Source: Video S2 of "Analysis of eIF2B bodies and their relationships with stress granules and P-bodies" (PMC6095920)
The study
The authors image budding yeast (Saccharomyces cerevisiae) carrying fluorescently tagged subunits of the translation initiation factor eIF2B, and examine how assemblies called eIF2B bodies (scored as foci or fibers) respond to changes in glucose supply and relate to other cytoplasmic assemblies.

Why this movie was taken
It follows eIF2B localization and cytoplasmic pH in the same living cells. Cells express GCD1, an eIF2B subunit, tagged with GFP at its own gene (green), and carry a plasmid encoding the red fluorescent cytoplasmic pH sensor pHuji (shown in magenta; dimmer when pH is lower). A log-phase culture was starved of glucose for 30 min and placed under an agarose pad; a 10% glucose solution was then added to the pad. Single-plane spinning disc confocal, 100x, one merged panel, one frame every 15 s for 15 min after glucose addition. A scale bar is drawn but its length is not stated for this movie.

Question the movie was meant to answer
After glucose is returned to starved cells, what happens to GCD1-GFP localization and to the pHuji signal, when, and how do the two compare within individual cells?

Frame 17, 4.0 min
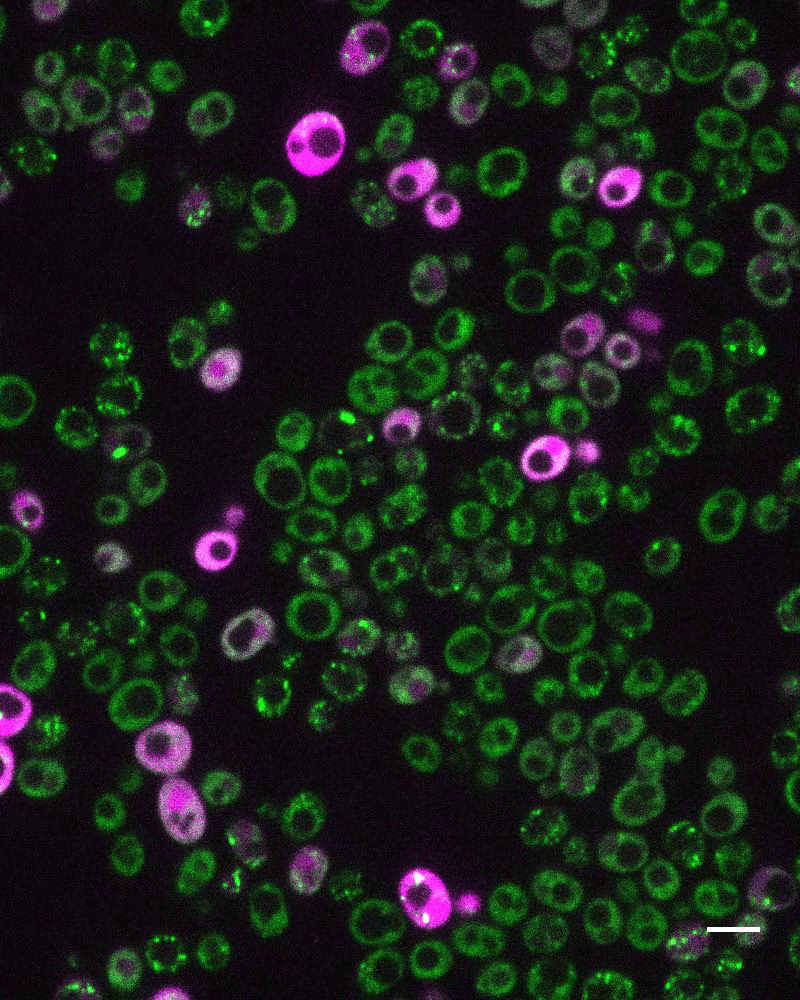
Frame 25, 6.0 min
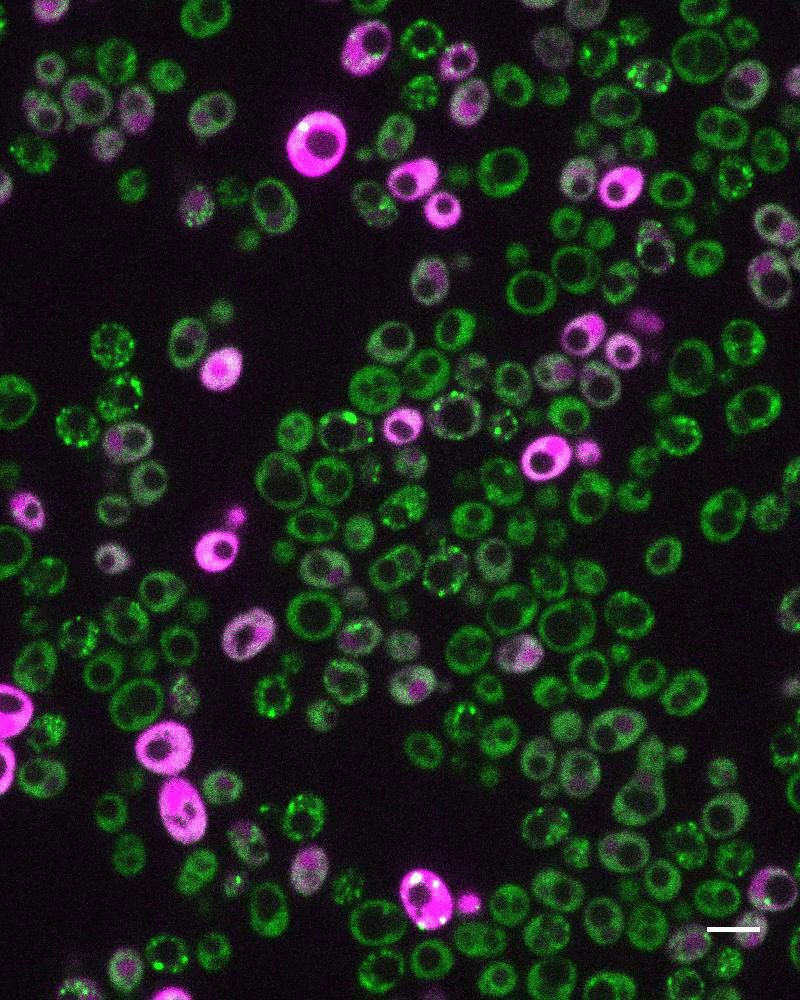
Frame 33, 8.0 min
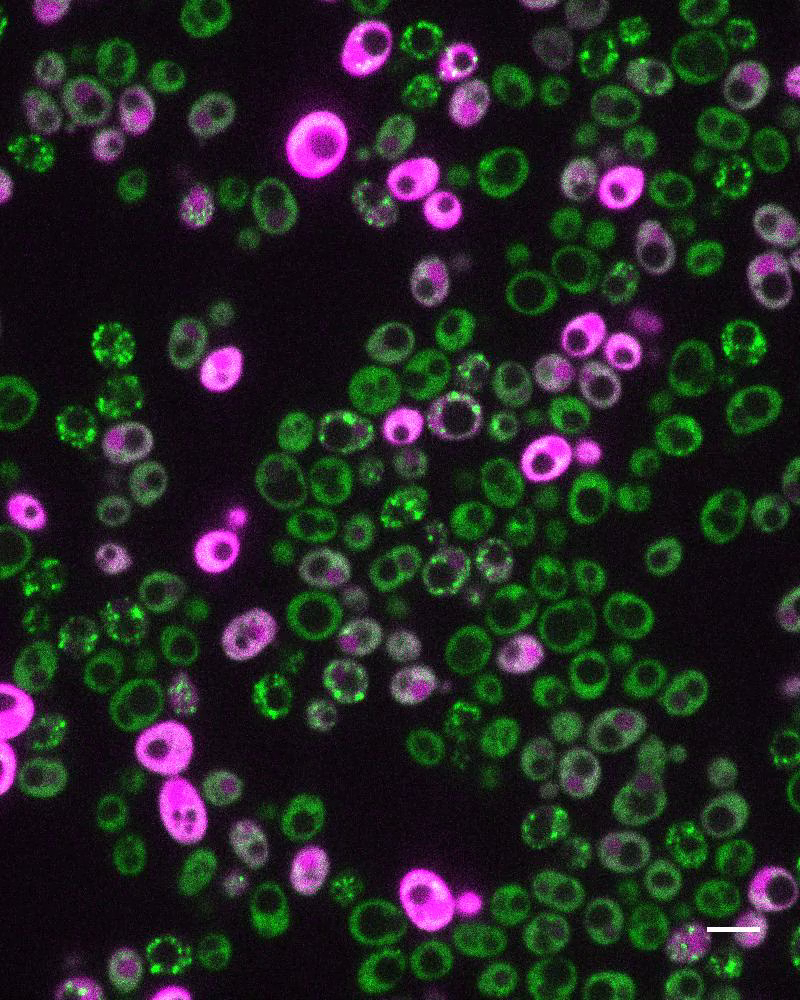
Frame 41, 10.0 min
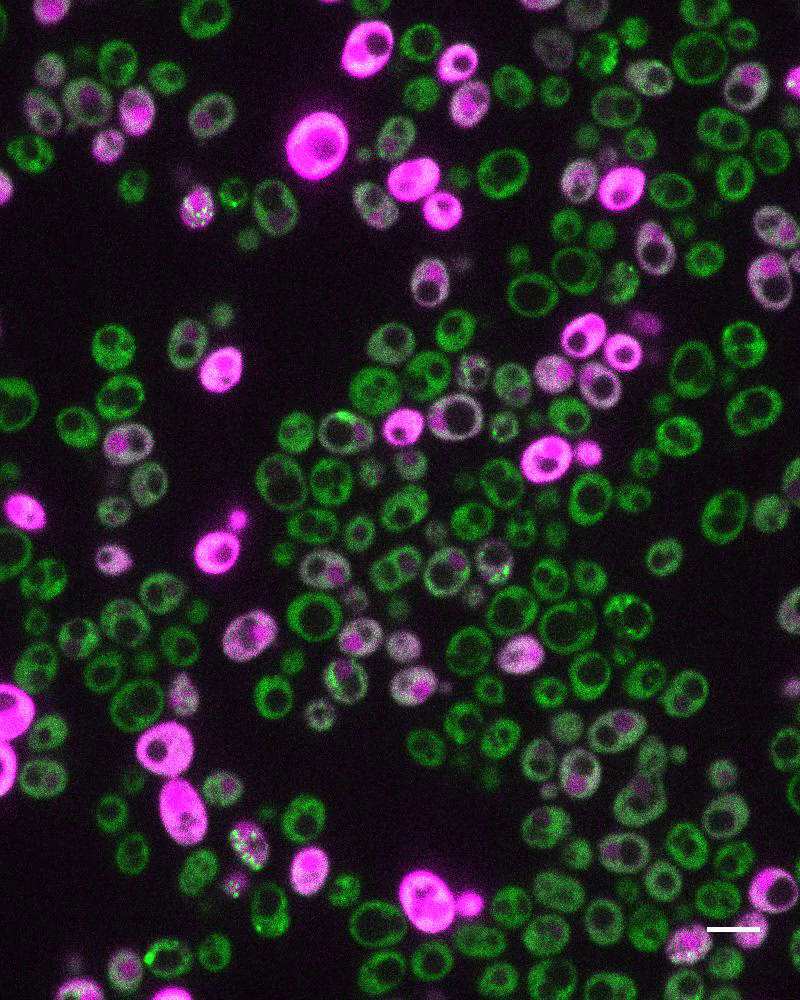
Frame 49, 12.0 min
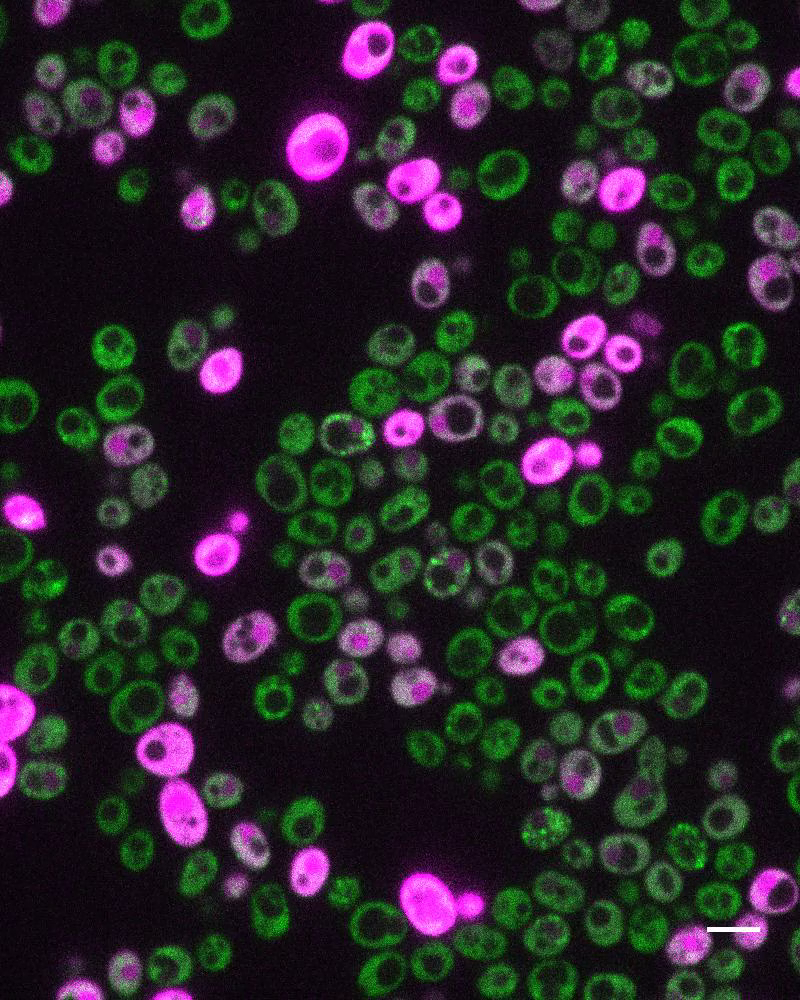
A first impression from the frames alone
EIF2B foci get brighter, or re-form, during glucose recovery before they dissolve. Seen: after an early thinning, many cells hold brighter GCD1 foci at about 6.5 to 8.5 min than they did starved, and some nearly smooth cells regain them; most then clear by 10 min. pHuji is rising steeply at the time. Established: eIF2B assembly is usually described as a starvation response that reverses on refeeding. Inference: recovery passes through a state that favours assembly, such as an ATP dip from sudden sugar phosphorylation, altered guanine nucleotide levels, or a change in eIF2B regulation. A one-way dissolution model does not predict this.

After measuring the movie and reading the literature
Some starvation protein clumps re-form during refeeding
In one movie of starved yeast given sugar back, 17 of 100 clump-bearing cells partly lost their eIF2B protein clumps at about 5 to 7 minutes and then regained them before the clumps finally dissolved; most of the extra brightness of the clumps probably comes from the fluorescent tag responding to cell acidity.

First, what is missing. The claim needs whole-cell volumes, a ratiometric pH sensor, an ATP sensor and a repeat of the same strain; none can be had from these files. The one other movie, Video S1 (GCD2-GFP), does not repeat the timing: 6 dips at frames 6-15 and 2 at frames 21-30 among 79 focal cells.

eIF2B, a translation factor, gathers into bodies when yeast run out of glucose, and bodies dissolve as sugar returns and acidity falls. The first reader saw foci brighten or re-form midway. These are two things.

Brightening. Raw foci exceed their starved peak in 54 of 100 focal cells, but after dividing by cell brightness in only 9. Whole-cell GFP rises with pHuji (half-rise times rho 0.73, n = 32). I infer that tag brightening with pH explains most of it.

Re-formation. With a measure that ignores overall brightness, 17 of 100 focal cells dip at 5-7 min and rebound; a null from their own starved fluctuations gives 2.7, at most 7. Smooth cells show almost none. The diffuse share falls as foci return. Strips show it: cell 116 is smooth from about frame 23 to 31 and then studded with foci; neighbours 174 and 183 clear and regain foci together, later than the null-tested window. Full clearing and regain is rare, 6 cells. The final loss takes about two frames.

Against it. The population shows a pause, not a rise. Simple rises are no commoner than in the starved period, and a pre-dissolution test was not significant (p = 0.15). Late focus drift in S1 produces false regain calls, so plane effects remain a live rival. Window and threshold were chosen after looking.

pH. Of 17 timed re-forming cells, 9 could be scored with pHuji: at the regained peak 4 had recovered 77-96%, 4 only 23-48%, and one was unusable. So the data do not exclude a still-acid cytosol in general; they argue against it in four cells. The cause, including a nucleotide dip or Gcn2, is untested.

In print. Fig. S2b, the plot of this experiment, has an unremarked shoulder and its example cell dissolves once; the text and Fig. 3 score dissolution only. The nearest study opened, PMC7358136, describes dissolution within 10 min. What is left as new is loss followed by regain.

Verdict: regain in a minority is probably real (about 75%); the extra brightness is mostly optical; the mechanism is open.

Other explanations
1. GFP brightening with pH as sole cause. For: the absolute excess mostly disappears on normalisation (9/100). Against: it cannot create foci in smooth cells (c116, c174) or lower the diffuse share. 10%.
2. Focal drift or foci crossing a single plane as sole cause. For: in the starved window as many cells show rises as later (CV rise >0.08: 22 vs 21-27; >0.12: 9 vs 7; >0.16: 4 vs 0-1), and S1 gives 17 smooth-to-focal calls from frame 46 on, during focus drift, so drift can mimic this. Against: smooth-cell CV is flat in the main movie, outlines mostly steady, and the starved-fluctuation null gives too few dips. 15-20%.
3. Cells still acid, or brief re-acidification, when foci return. For: 4 of 9 scorable cells peak at 23-48% of pHuji recovery; eIF2B assembly needs low pH (PMC7358136). Against: pHuji does not fall in c174 or c183 as foci return, and 4 of 9 peak at 77-96%. 20%.
4. Uneven glucose supply under the pad. Not measured. 15%.
5. ATP or guanine-nucleotide dip: untested, 30%. 6. Gcn2/eIF2alpha phosphorylation: untested, 10%; PMC13324837 cites reports that Gcn2 loss does not affect body formation on glucose depletion.
Rivals 3-6 concern the cause if (A) is real and 1-2 whether it is real, so the figures are not one sum.

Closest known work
Nearest opened: PMC7358136 (passages). Same: eIF2B assemblies form at low cytosolic pH and dissolve within 10 min of nutrient return. Differs: no regain during recovery in the passages read. Left as new: loss followed by regain in 17 of 100 focal cells during refeeding. PMC6095920 (source, passages and figures opened): same movie, scored as dissolution only. PMC13324837 (passages opened): eIF2B granules distinct from bodies under sorbic acid, reversible; not refeeding. PMC13406880 (passages opened): Sam1 foci dissolve on refeeding only if glucose can be metabolised; no regain in passages read. PMC7815144 (passages opened): models cell-to-cell differences in glycolytic start-up with low ATP; no assemblies. PMC7618711 (passages opened): NTP fall on glucose withdrawal, not re-addition. PMC11920827 (not opened; abstract): proteasome condensates contact and release the nuclear edge while dissolving; motion, not regain.

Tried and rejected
Results against the reading: thresholded focal fraction F fell from valley to mid-movie in most cells (mid > valley x1.3 in 8, the reverse in 64, of 94); F rises >0.05 were no commoner in the mid window than starved (24 vs 30); pre-dissolution vs valley 22 up, 13 down of 60, p = 0.15; pre-dissolution above start 7, below 40 of 60. CV rises were no commoner than in the starved window; only bracketed dips exceeded the null. Alignment on GFP or pHuji half-rise gave a plateau, no bump. Alignment on dissolution gave a small bump (0.068 > 0.079) that alignment bias could make. S1 did not repeat the clustering and shows that focus drift can produce false smooth-to-focal calls. The 0.08 threshold and the frame 21-30 window were chosen after seeing the data. First segmentation was replaced; a check gave no output and was rerun as 23. Not run: the same null on frames 31-46 and on S1, and a per-cell axial focus test.

